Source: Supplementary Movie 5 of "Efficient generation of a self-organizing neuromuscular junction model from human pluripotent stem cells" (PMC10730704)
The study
The authors differentiate human pluripotent stem cells into flat, adherent cultures intended to contain spinal neurons, skeletal muscle and glia together, and also make these cultures from iPSCs of patients with type 1 spinal muscular atrophy (SMA), caused by loss of SMN1.

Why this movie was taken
It belongs to the contraction analysis of SMA cultures at day 50, untreated and with 10 µM acetylcholine (the neuromuscular transmitter) or 10 µM curare (a blocker of its receptor). It is greyscale brightfield with no fluorescent marker; the methods describe a Leica SP8, 20x, and 3-minute recordings. One field is shown at a time. A date and clock are printed at top left, from 3:59:41 PM in the first frame to 6:21:16 PM in the last, so separate recordings are probably joined; watch for clock jumps. The first and last frames carry no condition labels, so which segment is which treatment, the exact patient line, and whether a control is included are unsure. No scale is given.

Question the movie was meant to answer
Is there any movement in the culture, what is it like, where and how often, and does it differ between recordings?

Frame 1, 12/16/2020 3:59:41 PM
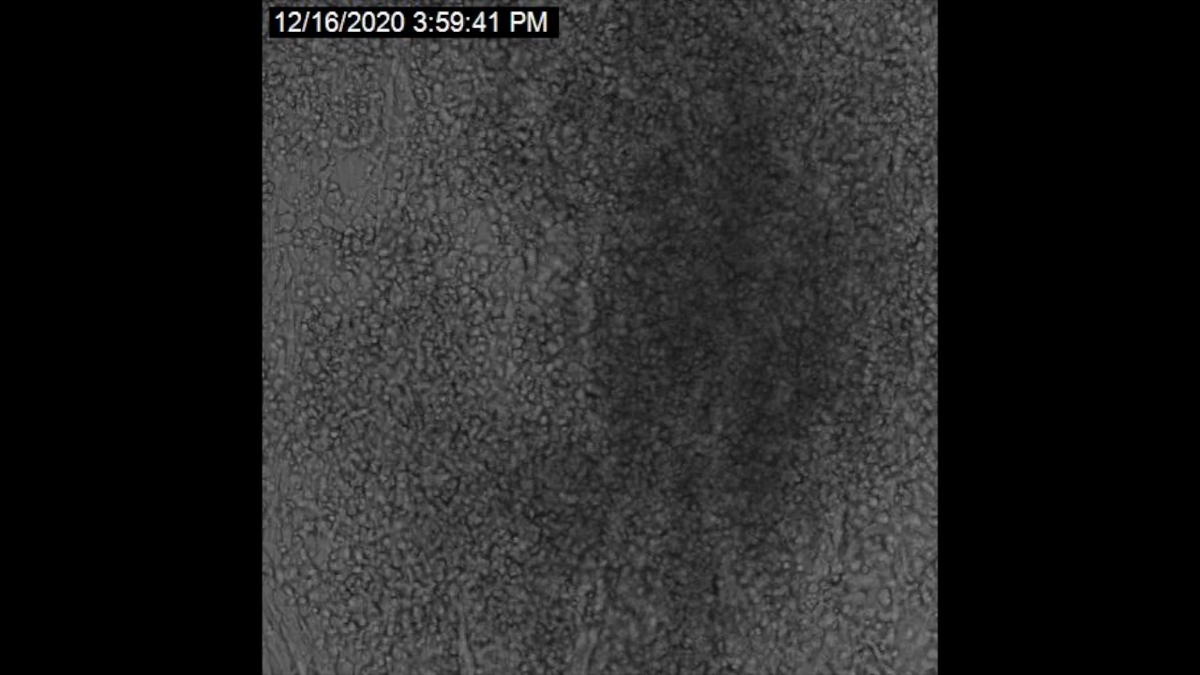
This dense, adherent culture was designed to hold a whole motor unit: spinal motor neurons, skeletal muscle fibres and the glia that support their contacts. In a working junction, a motor neuron spike releases acetylcholine onto nicotinic receptors. The fibre depolarizes, its sarcoplasmic reticulum releases calcium, and actin and myosin shorten it, tugging on attached neighbours. In SMA, loss of SMN1 leaves too little SMN protein, and motor neurons and their junctions fail. Added acetylcholine bypasses the nerve terminal and asks whether muscle can still respond, although prolonged exposure can desensitize receptors; curare asks whether movement depends on those receptors, since fibres that fire on their own would persist.

At this moment the cells form a crowded, nearly continuous carpet. Small rounded bodies, possibly neuronal or progenitor somata, pile up over most of the field, and a broad central band transmits less light, probably because the tissue is thicker there. Elongated, roughly parallel strands run along the left margin and emerge near the lower edge; they could be myotubes, but also neurite bundles or aligned glia, and no striations are resolved. Any fibres beneath the carpet would reveal themselves only by dragging the cells above. One frame cannot show whether anything is contracting, and the treatment is unlabelled.

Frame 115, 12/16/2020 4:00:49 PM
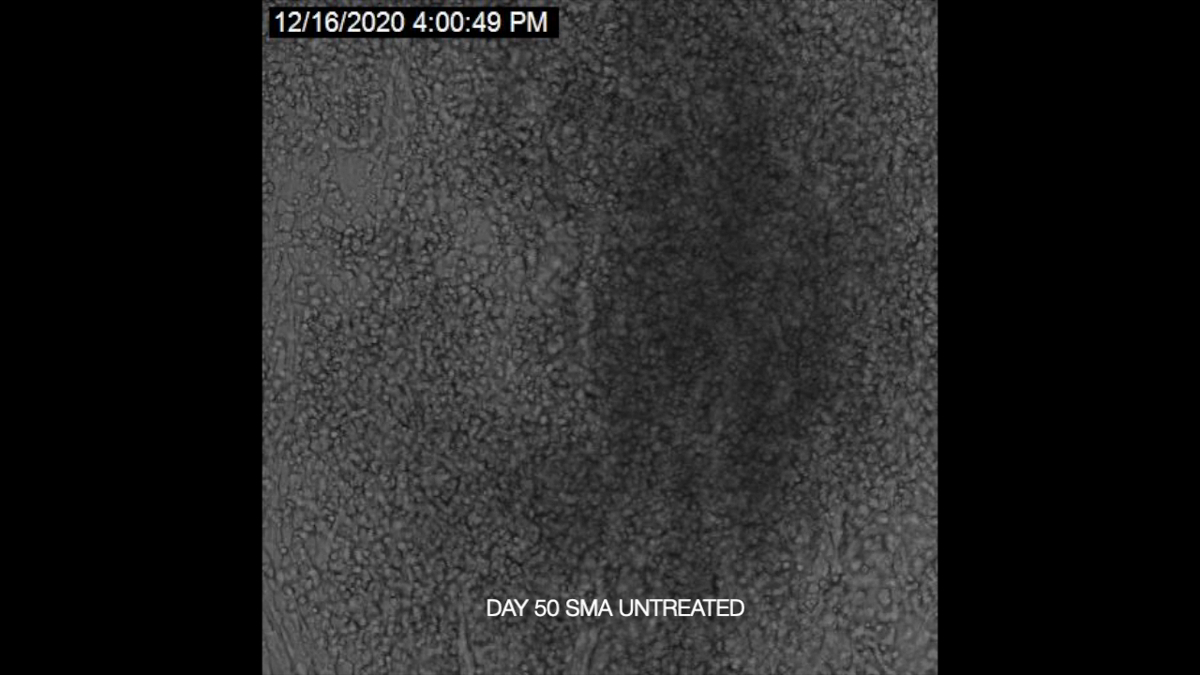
The untreated day 50 SMA culture is twitching: small groups of cells in the carpet are tugged sideways and then recover, while their neighbours stay put, as expected when a few fibres beneath them shorten. At 3:59:45 an elongated patch left of the thick band jerks by roughly a sixth of a cell's width and is almost back within about a second. Around 3:59:49 and again at 4:00:09 and 4:00:12, two separate patches along the band's left border move in the same instant and toward each other, which fits the two ends of one shortening fibre or bundle. From 4:00:29 the strands at the lower left margin pull at least three times, some 6–10 s apart.

So this field holds contractile cells that are coupled to the carpet, despite low SMN. The twitches are weak and scattered, never engaging the whole field. Whether motor neurons trigger them through acetylcholine or immature fibres fire by themselves, as nerve-free rat myotubes do [PMC5095645], cannot be told from movement alone; the drug recordings should help.

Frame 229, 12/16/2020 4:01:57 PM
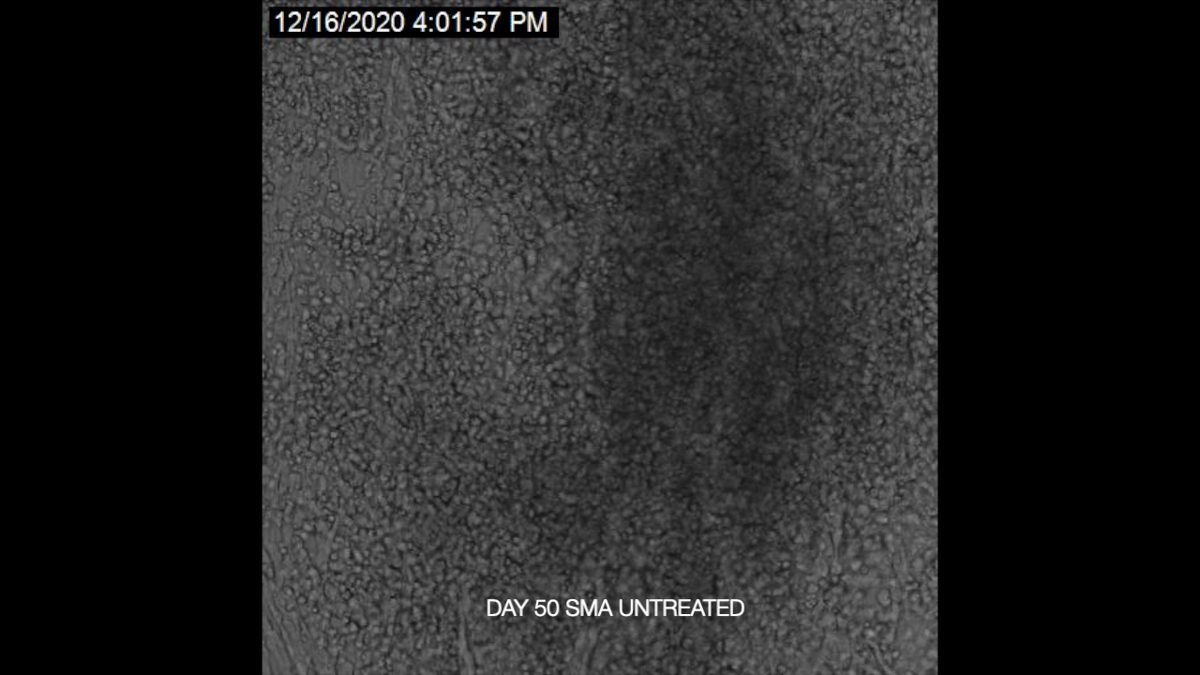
The untreated SMA culture keeps twitching, at new sites and in no common rhythm. The strands near the lower right edge pull once at 4:01:04, the lower left strands once more at 4:01:15, and at 4:01:19 the largest tug so far moves about 6% of the field along the thick band's left border, followed about 3 s later by a patch in the carpet below. At 4:01:57 two patches on the left-margin strands begin to shift.

Each patch jumps within about a second and then settles back over one to several seconds, with its cells keeping their neighbours. That asymmetry fits active shortening followed by slower elastic recoil, rather than a nudge to the dish, which would move everything, or cell migration, which would not return. The changing sites suggest several fibres or small motor units firing independently. The tug along the band's border could mean more fibres recruited together, or one strong fibre dragging thick tissue. Neither nerve drive nor spontaneous fibre firing can yet be excluded, and twitches briefer than about a second may still be missed.

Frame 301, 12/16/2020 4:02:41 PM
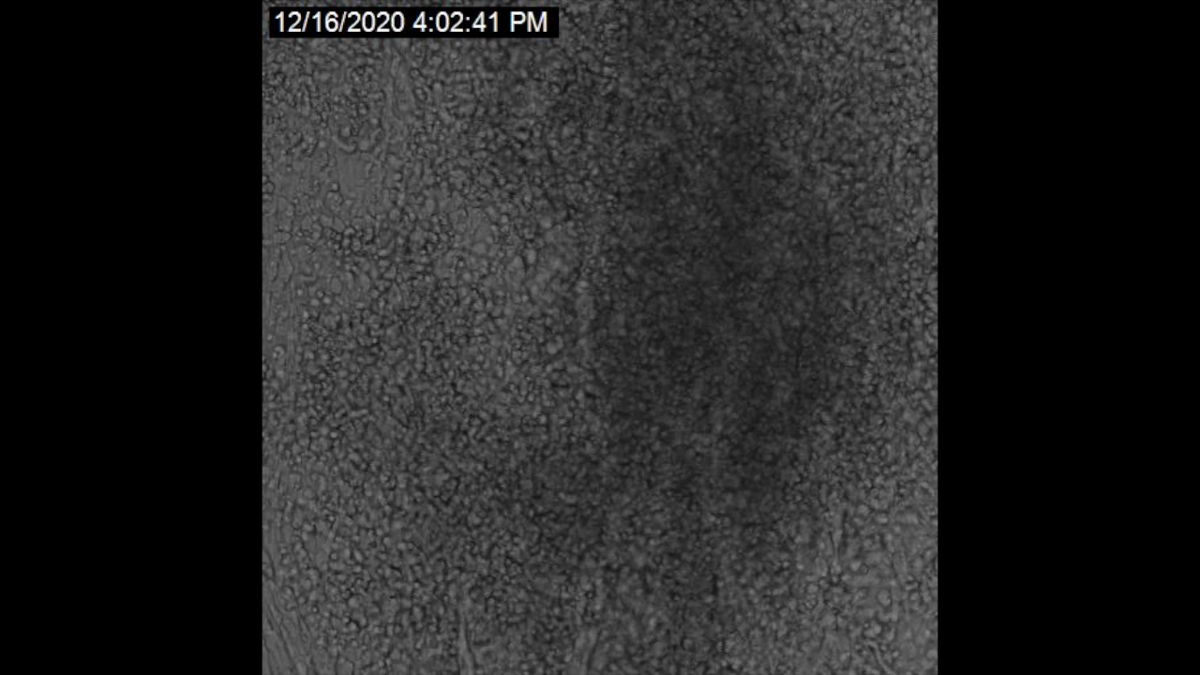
The untreated SMA culture ends its three-minute baseline with its clearest burst. At 4:02:22, 4:02:25 and 4:02:28 two patches on the left side of the thick band, about a third of the field apart, are tugged in the same instants and toward each other, by up to about a fifth of a cell's width. This is what one long fibre, or a bundle firing as a unit, would do as it shortened between its two anchored ends. The lower patch is still partly displaced when the recording stops, so the fibre has not fully relaxed, or the soft tissue recoils slowly.

Other sites act separately: the left-margin strands stay pulled for several seconds after 4:01:57, a patch to the right of the band moves at 4:02:14, and another at 4:02:33.

The baseline is therefore active but weak and patchy. That makes both drugs informative: curare has movement to block, and acetylcholine has a baseline to exceed. The firing source is still unknown, and without a matched healthy culture the weakness cannot be assigned to SMN loss.

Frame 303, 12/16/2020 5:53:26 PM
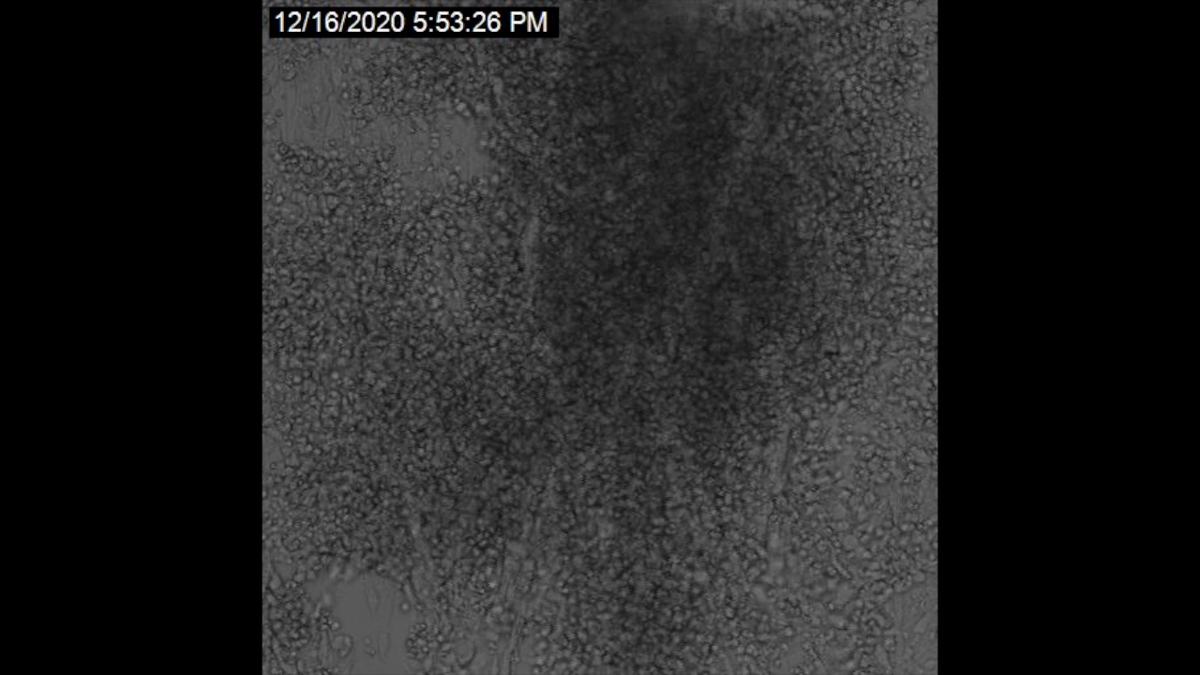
The SMA culture has been re-recorded almost 1 h 51 min after its baseline, so this jump cannot be read as contraction. The tissue is probably the same: the thick central band, neighbouring strands and thin upper-left patches recur in matching positions, offset together as if the dish had been repositioned. No treatment label is visible, so acetylcholine or curare exposure cannot yet be assigned.

The upper-left patches now look wider and barer, with flat, elongated cells exposed beneath the rounded ones. Loosely attached cells may have washed off during medium or drug addition, or cells may have migrated or detached during the gap; a focus shift could exaggerate this. None of these requires muscle activity.

Some cells near the lower-right strands have comb-like edges, which could mean movement during a line scan but also scanner jitter or vibration. Repeated local displacement of the same cells in this segment would be needed to call it twitching.

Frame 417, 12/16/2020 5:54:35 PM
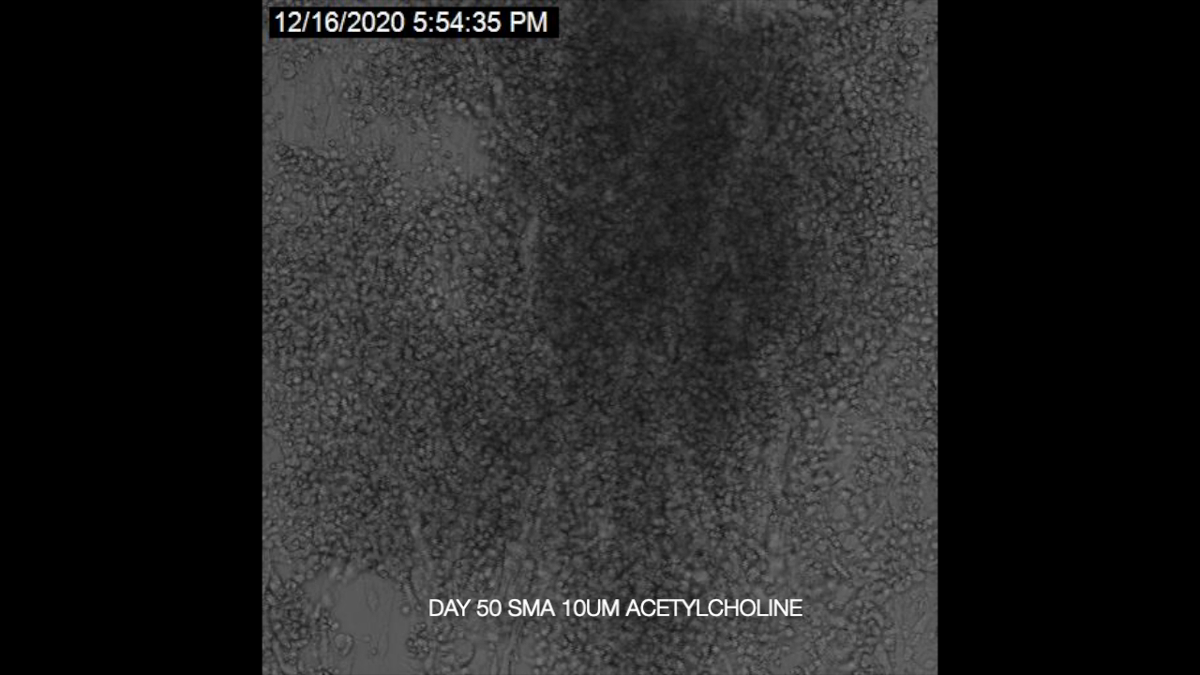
The SMA culture, now labelled as treated with 10 µM acetylcholine, goes on contracting locally. As the recording opens, cells at the thick band's lower right border, just above the strands, are drawn along by about a fifth of a cell's width, peak at 5:53:31 and settle back over the next 6 s or so. The slow build-up looks more like several twitches adding together than a single one. A patch at the left margin jerks at 5:54:09, one at the right margin at 5:54:21, and a second right-margin site gives a series of faint flicks. The cells keep their neighbours and the bare patches keep their outlines.

Acetylcholine on responsive fibres should open nicotinic channels throughout the dish at once, so a strong effect would be widespread shortening, possibly sustained at first. That is not seen: contraction stays patchy and no greater than at baseline. Receptors may be few or poorly clustered; motor neurons from SMA patient cells induce fewer and smaller receptor clusters on myotubes [PMC4400613]. Because the time of addition is not shown, an early response lost to desensitization or transmitter breakdown is equally possible.

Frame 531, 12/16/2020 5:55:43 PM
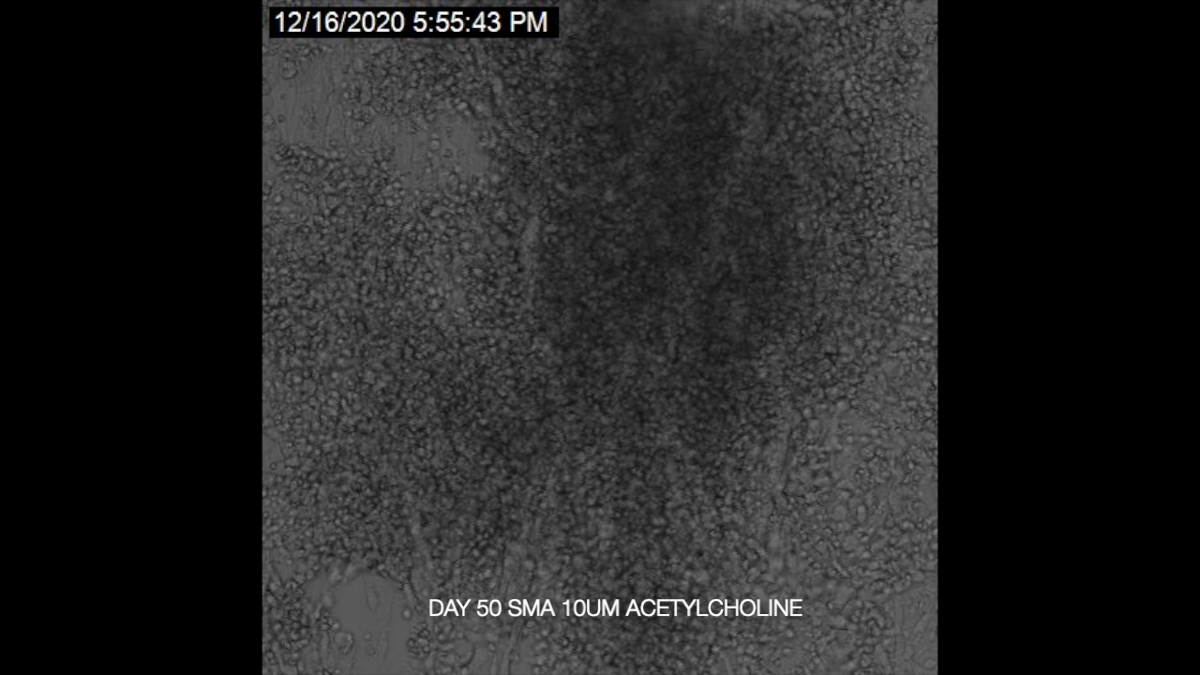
Under acetylcholine the SMA culture keeps contracting, and one site turns rhythmic. A patch left of the thick band's lower part is tugged at 5:54:37 and recovers. From about 5:55:09 a small area near the upper end of the band begins to pull and release repeatedly, often every 2.5–5 s, and is still doing so at the end of this interval. A third site, in the carpet left of the band's lower end, twitches several times between 5:55:23 and 5:55:34.

Repeated pulling at one spot suggests a fibre firing in bursts. A motor neuron or local circuit could be pacing it, since some neurons also carry acetylcholine receptors, or the fibre's own unstable membrane could be. The sampling is too coarse to give its true rate, because faster beats would be folded into slower ones. The transmitter has not silenced the muscle, so receptor desensitization, if it occurred, has not prevented firing. Nor has it recruited the whole field, which argues against many sensitive fibres responding together. The rest of the carpet keeps its arrangement.

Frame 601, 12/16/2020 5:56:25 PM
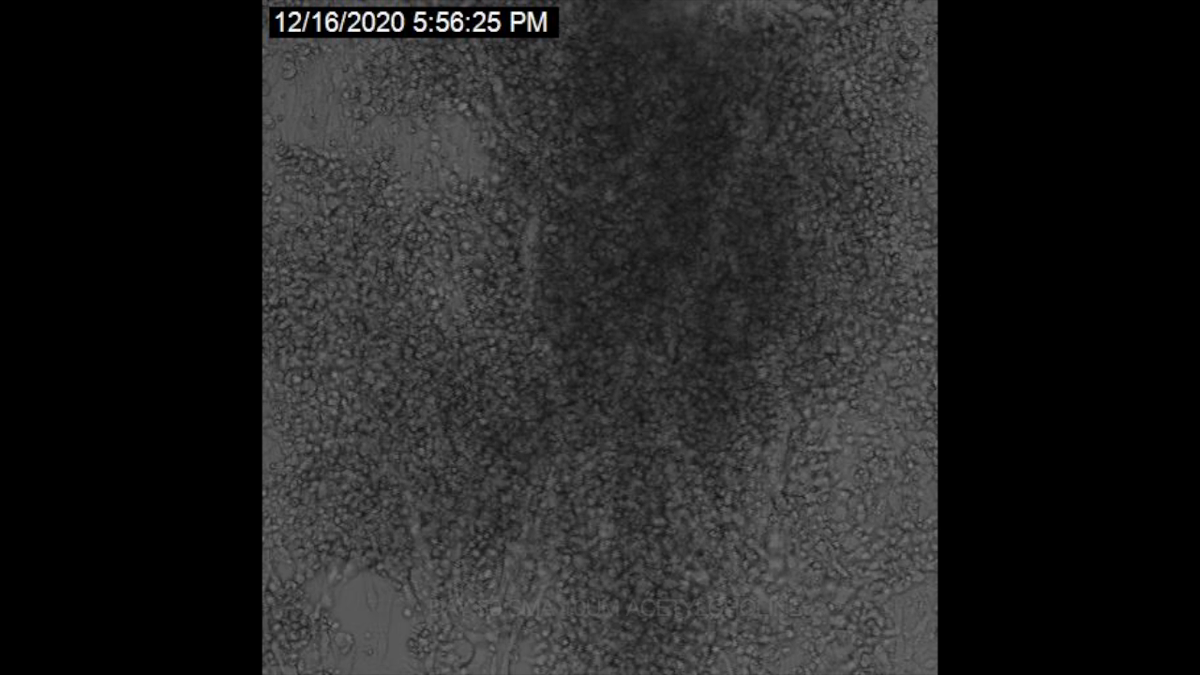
The SMA culture produces its strongest contraction just before the acetylcholine recording ends. At 5:56:08 a patch covering nearly 9% of the field, in the carpet above the lower-left bare patch, is pulled away from that patch within about a second. Its most displaced cells move by nearly half a cell's width, stay pulled for several seconds, and have recovered only a little more than halfway when the recording stops at 5:56:25. A neighbouring site moves 2–3 s earlier, so activity may have spread, though two independent fibres could fire close together. The rhythmic site near the top of the band stops at about 5:56:00, and a patch to the band's right jerks at 5:55:50.

Some fibres here can therefore shorten forcefully and hold tension, so the muscle is neither absent nor inert. A held pull could reflect a burst of action potentials fusing into a brief tetanus, or slow calcium removal in immature fibres. It comes more than two and a half minutes into the recording and at one place, so it cannot be taken as a direct response to the drug.

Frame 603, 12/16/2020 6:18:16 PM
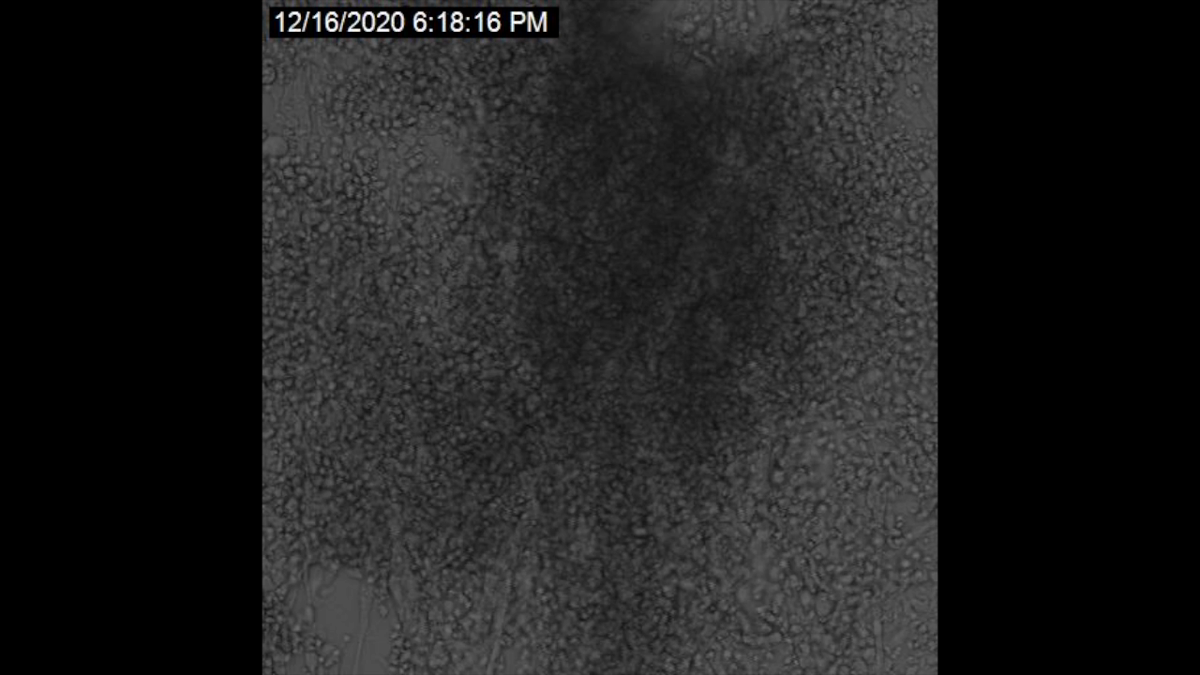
The SMA culture enters a third recording after a gap of nearly 22 minutes, so the differences from the last frame cannot be read as contraction. The thick band and the bare patch near the lower-left strands persist, slightly shifted together, which suggests the same tissue after repositioning. No treatment label is visible; curare is the likely condition, but whether acetylcholine was washed out first is unknown.

The upper-left clearing now appears smaller and partly covered by rounded cells. Loose cells may have drifted or settled there during fluid exchange, and the softer focus may contribute, so its earlier widening need not mean lasting cell loss. Neither change requires muscle force.

If this is curare, it should compete for muscle nicotinic receptors and block nerve-driven twitches. The culture was contracting before, so there is now something to block: a clear fall in twitching would point to receptor-driven activity, whereas twitches that continue would suggest fibres firing on their own or an incomplete block.

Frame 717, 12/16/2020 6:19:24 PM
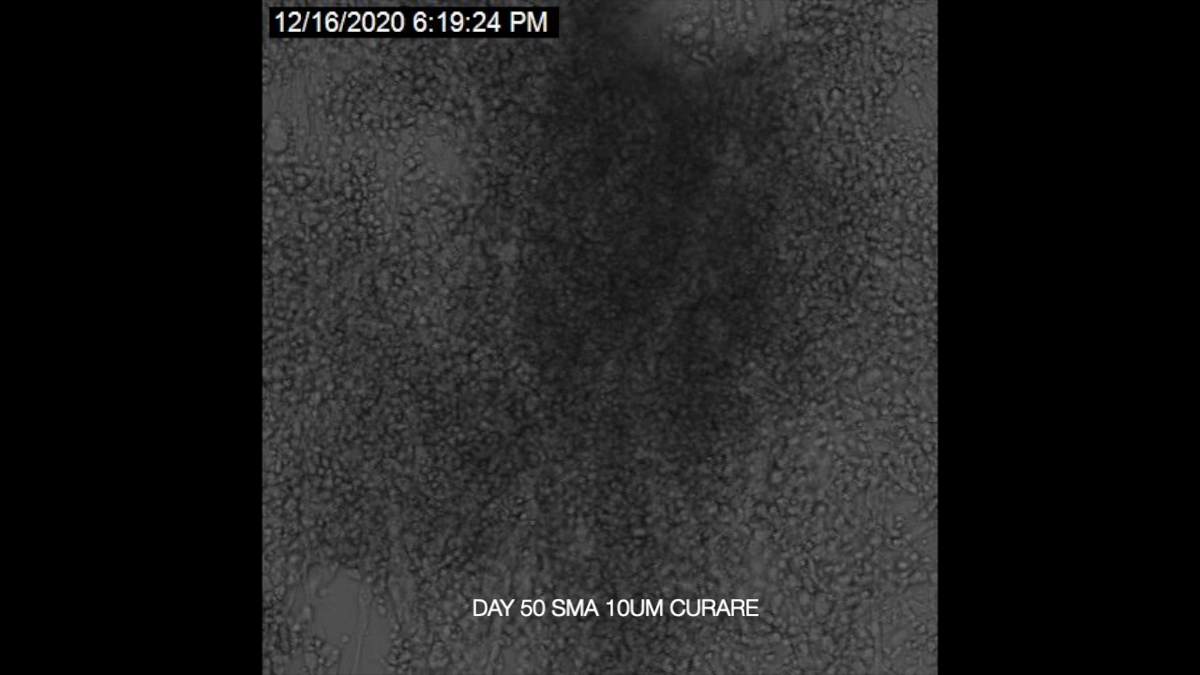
The SMA culture, now confirmed as treated with 10 µM curare, has become much quieter. Over these 68 seconds no sizeable patch of the carpet is tugged; only a few cells at the left margin shift faintly, around 6:19:03–6:19:16, too little to call a twitch with confidence. Curare binds muscle-type receptors well below this dose [PMC6319706], so the simplest reading is that much of the earlier twitching needed acetylcholine acting on muscle receptors, released by motor neurons or left over from the previous treatment. Run-down over more than two hours, or effects of handling, could also quieten the tissue.

One large rounded body at the upper-left margin does move, but not like muscle. It creeps by less than its own width while nearby cells stay put, then from about 6:19:14 pushes out a bulge and becomes elongated. Such shape change is typical of a blebbing cell, in which the membrane balloons off the actin cortex, as in dying or loosely attached cells; its identity here is a guess. It needs no nicotinic receptors.

